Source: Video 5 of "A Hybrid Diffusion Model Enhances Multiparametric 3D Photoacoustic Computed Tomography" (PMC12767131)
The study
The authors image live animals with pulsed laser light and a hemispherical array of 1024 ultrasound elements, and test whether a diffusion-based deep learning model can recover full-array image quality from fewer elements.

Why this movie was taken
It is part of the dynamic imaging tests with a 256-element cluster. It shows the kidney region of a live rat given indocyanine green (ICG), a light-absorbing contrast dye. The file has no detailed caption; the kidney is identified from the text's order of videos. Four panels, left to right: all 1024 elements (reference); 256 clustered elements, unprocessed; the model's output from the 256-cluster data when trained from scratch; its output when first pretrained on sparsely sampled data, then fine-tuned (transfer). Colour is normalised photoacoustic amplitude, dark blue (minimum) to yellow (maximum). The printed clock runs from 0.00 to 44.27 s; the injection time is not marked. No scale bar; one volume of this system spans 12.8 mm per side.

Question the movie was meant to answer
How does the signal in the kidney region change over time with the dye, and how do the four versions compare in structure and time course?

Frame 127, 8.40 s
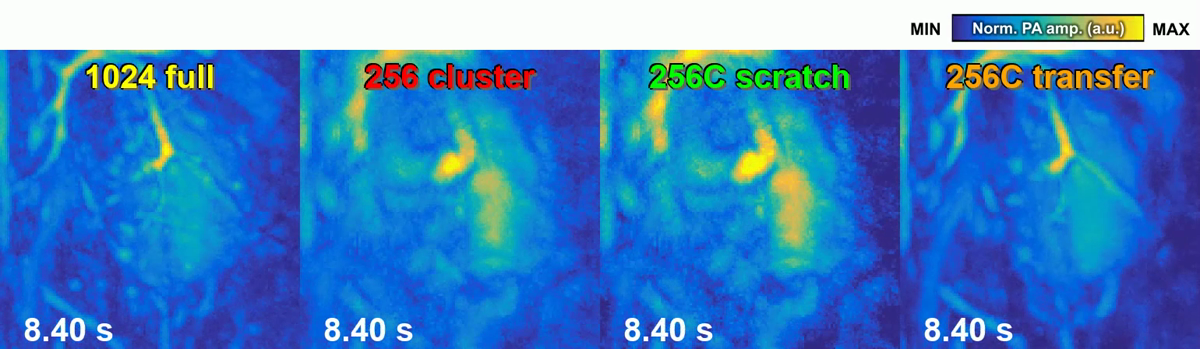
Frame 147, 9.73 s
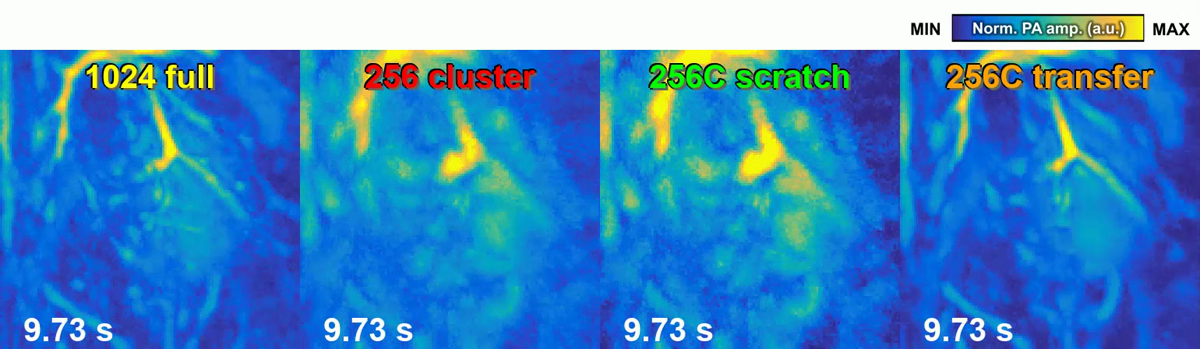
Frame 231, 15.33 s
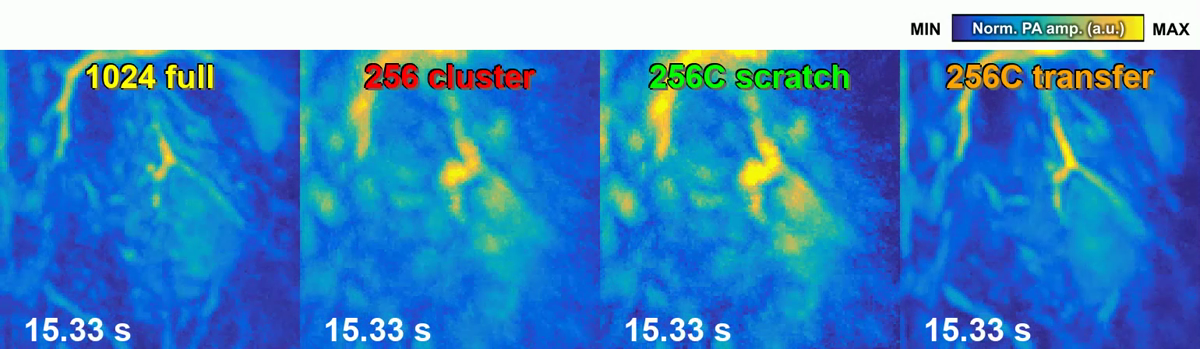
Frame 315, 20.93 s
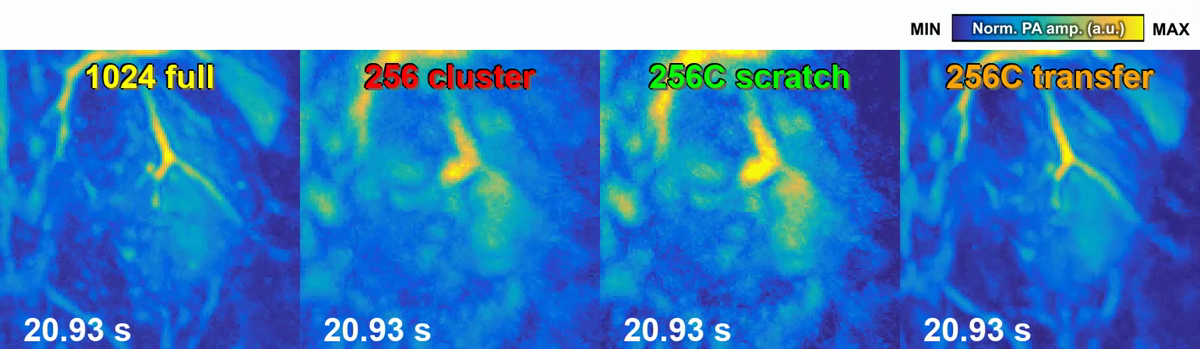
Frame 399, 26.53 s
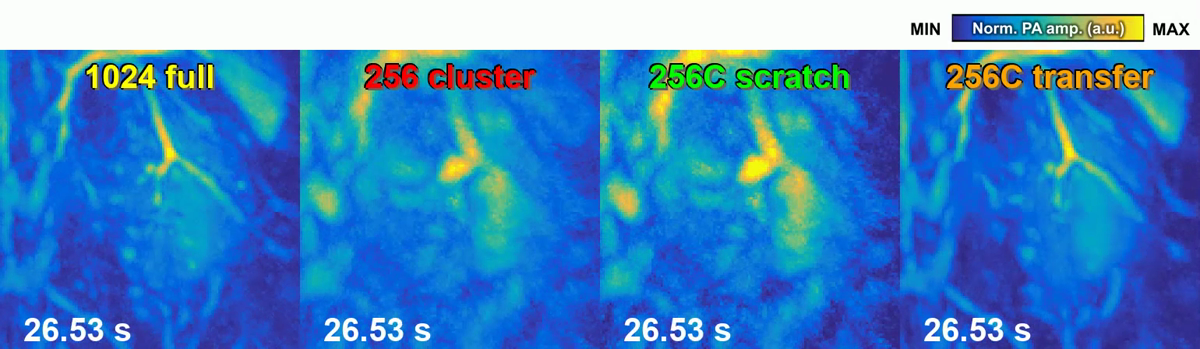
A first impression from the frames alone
Kidney body barely washes out while vessels lose more than half their dye gain. Frames: the kidney body rises from about 0.22 to 0.31, then stays near 0.28 to 0.29 to the end. The fork and long vessel fall to about 40 to 45% of their peak gain. Established knowledge: a pure plasma pool should fall in proportion to vessel dye. My earlier reading, 'plasma dye without trapping', is therefore incomplete. Inference: (a) some dye stays in kidney tissue, for example in interstitium outside fenestrated peritubular capillaries or in tubule cells; (b) dye in overlying vessels shades the kidney during the peak and releases the light as it clears, flattening both peak and washout; (c) overlying tissue contributes the persistent signal. The kidney easing after 8.4 s while vessels were still brightening favours (b) at least in part.

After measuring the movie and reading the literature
Kidney dye signal fades less than vessel signal
In one rat recording, the kidney signal spikes after dye injection, dips and then falls by only about a quarter while a nearby vessel loses about half; the source paper already plots this, and baseline drift, display compression or light shading could produce it without any dye being held in the kidney.

The cause of the kidney plateau could not be tested: this is one injection in one rat, shown as a maximum projection, without depth, fluence, spectral or tissue data. What can be judged is whether the fading differs.

ICG binds plasma proteins and is cleared by the liver, so a kidney holding it only in plasma should dim in step with blood. In the 1024-element panel, 3 of 3 overlapping kidney ROIs keep 57-68% of peak gain, against 41-50% in 5 of 5 vessel ROIs and 15-54% in 4 of 4 tissue ROIs. From the 12-18 s plateau the kidney keeps 77%, the long vessel 46% and central tissue 44%; registration leaves 79, 53 and 51%. 'Barely washes out' is too strong: the kidney loses 28-48% of its peak depending on ROI placement.

Several measurements blur the split. The fork's right arm keeps 69% by mean. The kidney's right edge (0.60) matches tissue outside it (0.61). In the raw 256 panel kidney and tissue are nearly equal (0.63, 0.60). Video 2 is the same recording, not a repeat.

The kidney half-rises at 7.87 s, before fork arm (8.13 s) and long vessel (8.40 s), then spikes and dips at 10-11 s. This fits an arterial bolus in a high-flow organ (inference). Shading fitted after 12 s misses both spike and dip, though the left vessel may be a poor stand-in for overlying dye. Hence early easing is weak evidence for shading.

The later tail cannot be assigned. Vessel plus constant, shading and compression fit equally (RMSE 0.0031-0.0032) and beat proportionality (0.0116). A steadily filling pool fits worse than a constant (R2 0.62 against 0.81), while the liver fits uptake well (0.94). Kidney baseline was climbing before injection; extrapolated, this equals the late gain. Against drift alone, the lower kidney in the transfer panel hardly drifts yet keeps 77%.

Figure 5b already plots this spike, dip, plateau and vessel decay side by side, without discussing retention. Figure S10, the 256-cluster counterpart, could not be opened. The group's earlier paper reports the same kind of curves. Mouse photoacoustics reports gradual decay and suggests extravascular dye, with tumour histology.

Timing caution: 5 Hz acquisition and 0.7 Hz published respiration, against motion near 2.5 per clock second, suggest the clock runs about threefold fast (inference).

Conclusion: slower kidney fading is partly confirmed in one recording, already plotted and probably ordinary; trapping is neither shown nor excluded.

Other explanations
(a) Dye held in kidney tissue, about 10%.
- For: a positive constant after 12 s in 3 of 3 kidney ROIs (0.035-0.049) and 0.000 in central tissue.
- Against: the constant is not kidney-specific (right-hand outside tissue 0.015, lower-left vessel 0.022). Continuing uptake fits worse than a constant (R2 0.62 vs 0.81), while the liver fits uptake well (0.94). ICG is described as bound to plasma proteins and confined to vessels.

(b) Shading by overlying dye alone, about 15%.
- For: fits as well as any model after 12 s.
- Against: it predicts 0.060 at 8.1-8.9 s (observed 0.088) and 0.067 at 10-11 s (observed 0.058). Caveat: this uses the lagging left vessel as input; the dye actually overlying the kidney was not measured, so shading is weakened, not refuted.

(c) Overlying tissue alone, about 5%. Not separable in a projection. Central tissue halves (0.44), but right-hand tissue keeps 0.61, so a contribution is possible.

(d) Drift, motion or ROI choice alone, about 10%. For: drift and 4-px shift are measured. Against: the difference survives registration and ROI sliding.

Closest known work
Nearest: PMC12767131 (source, opened): the same recording, with the same curves in Fig. 5b. Nothing in the measured curves is left as new; only the unproven reading of retention is not stated there.

PMC9811490 (DL-PACT; passages opened; figures not viewed): apparently the origin of the data (inference). ICG time curves in rat vessel, kidney and liver at 5 Hz, 800 nm; respiration 0.7 Hz. Retention not discussed in the passages read.

PMC5909364 (passages opened): mouse photoacoustic ICG in kidney, liver and vena cava; peak within about 30 s, then gradual decay. Suggests early signal is extravascular; the histology in the passages read is of tumour.

PMC3266258 (passages opened): mouse ICG circulation half-life 1 min 32 s; kidney uptake of a different dye.

PMC12287168 (passages opened): porcine kidney ICG fluorescence; dye described as intravascular, with accumulation on repeated dosing.

PMC7282620 (passages opened): simulations showing that arterial input shape alters egress.

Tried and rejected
- Registration: difference survives.
- ROI sliding: survives, wide range.
- Patlak-type uptake: poor for kidney, good for liver.
- Baseline red spots as a light gauge: rejected, their brightness changes inconsistently and the tissue shifts.
- Left background ROI: contaminated near the syringe graphic around 6.5-9 s.
- Repeated frames: no near-identical neighbouring kept frames.
- Raw 256 panel: does not separate kidney from tissue (0.63 vs 0.60).
- Side finding: 667 frames at the stated 5 Hz would last 133 s, not 44 s. Motion peaks near 2.5 cycles per clock second, against 0.7 Hz respiration in the earlier paper. The printed clock may run about three times fast. Inference only: alternate frames were kept, so the frequency may be aliased.
- Not possible: depth separation, fluence correction, unmixing, a second animal, Figure S10 image.

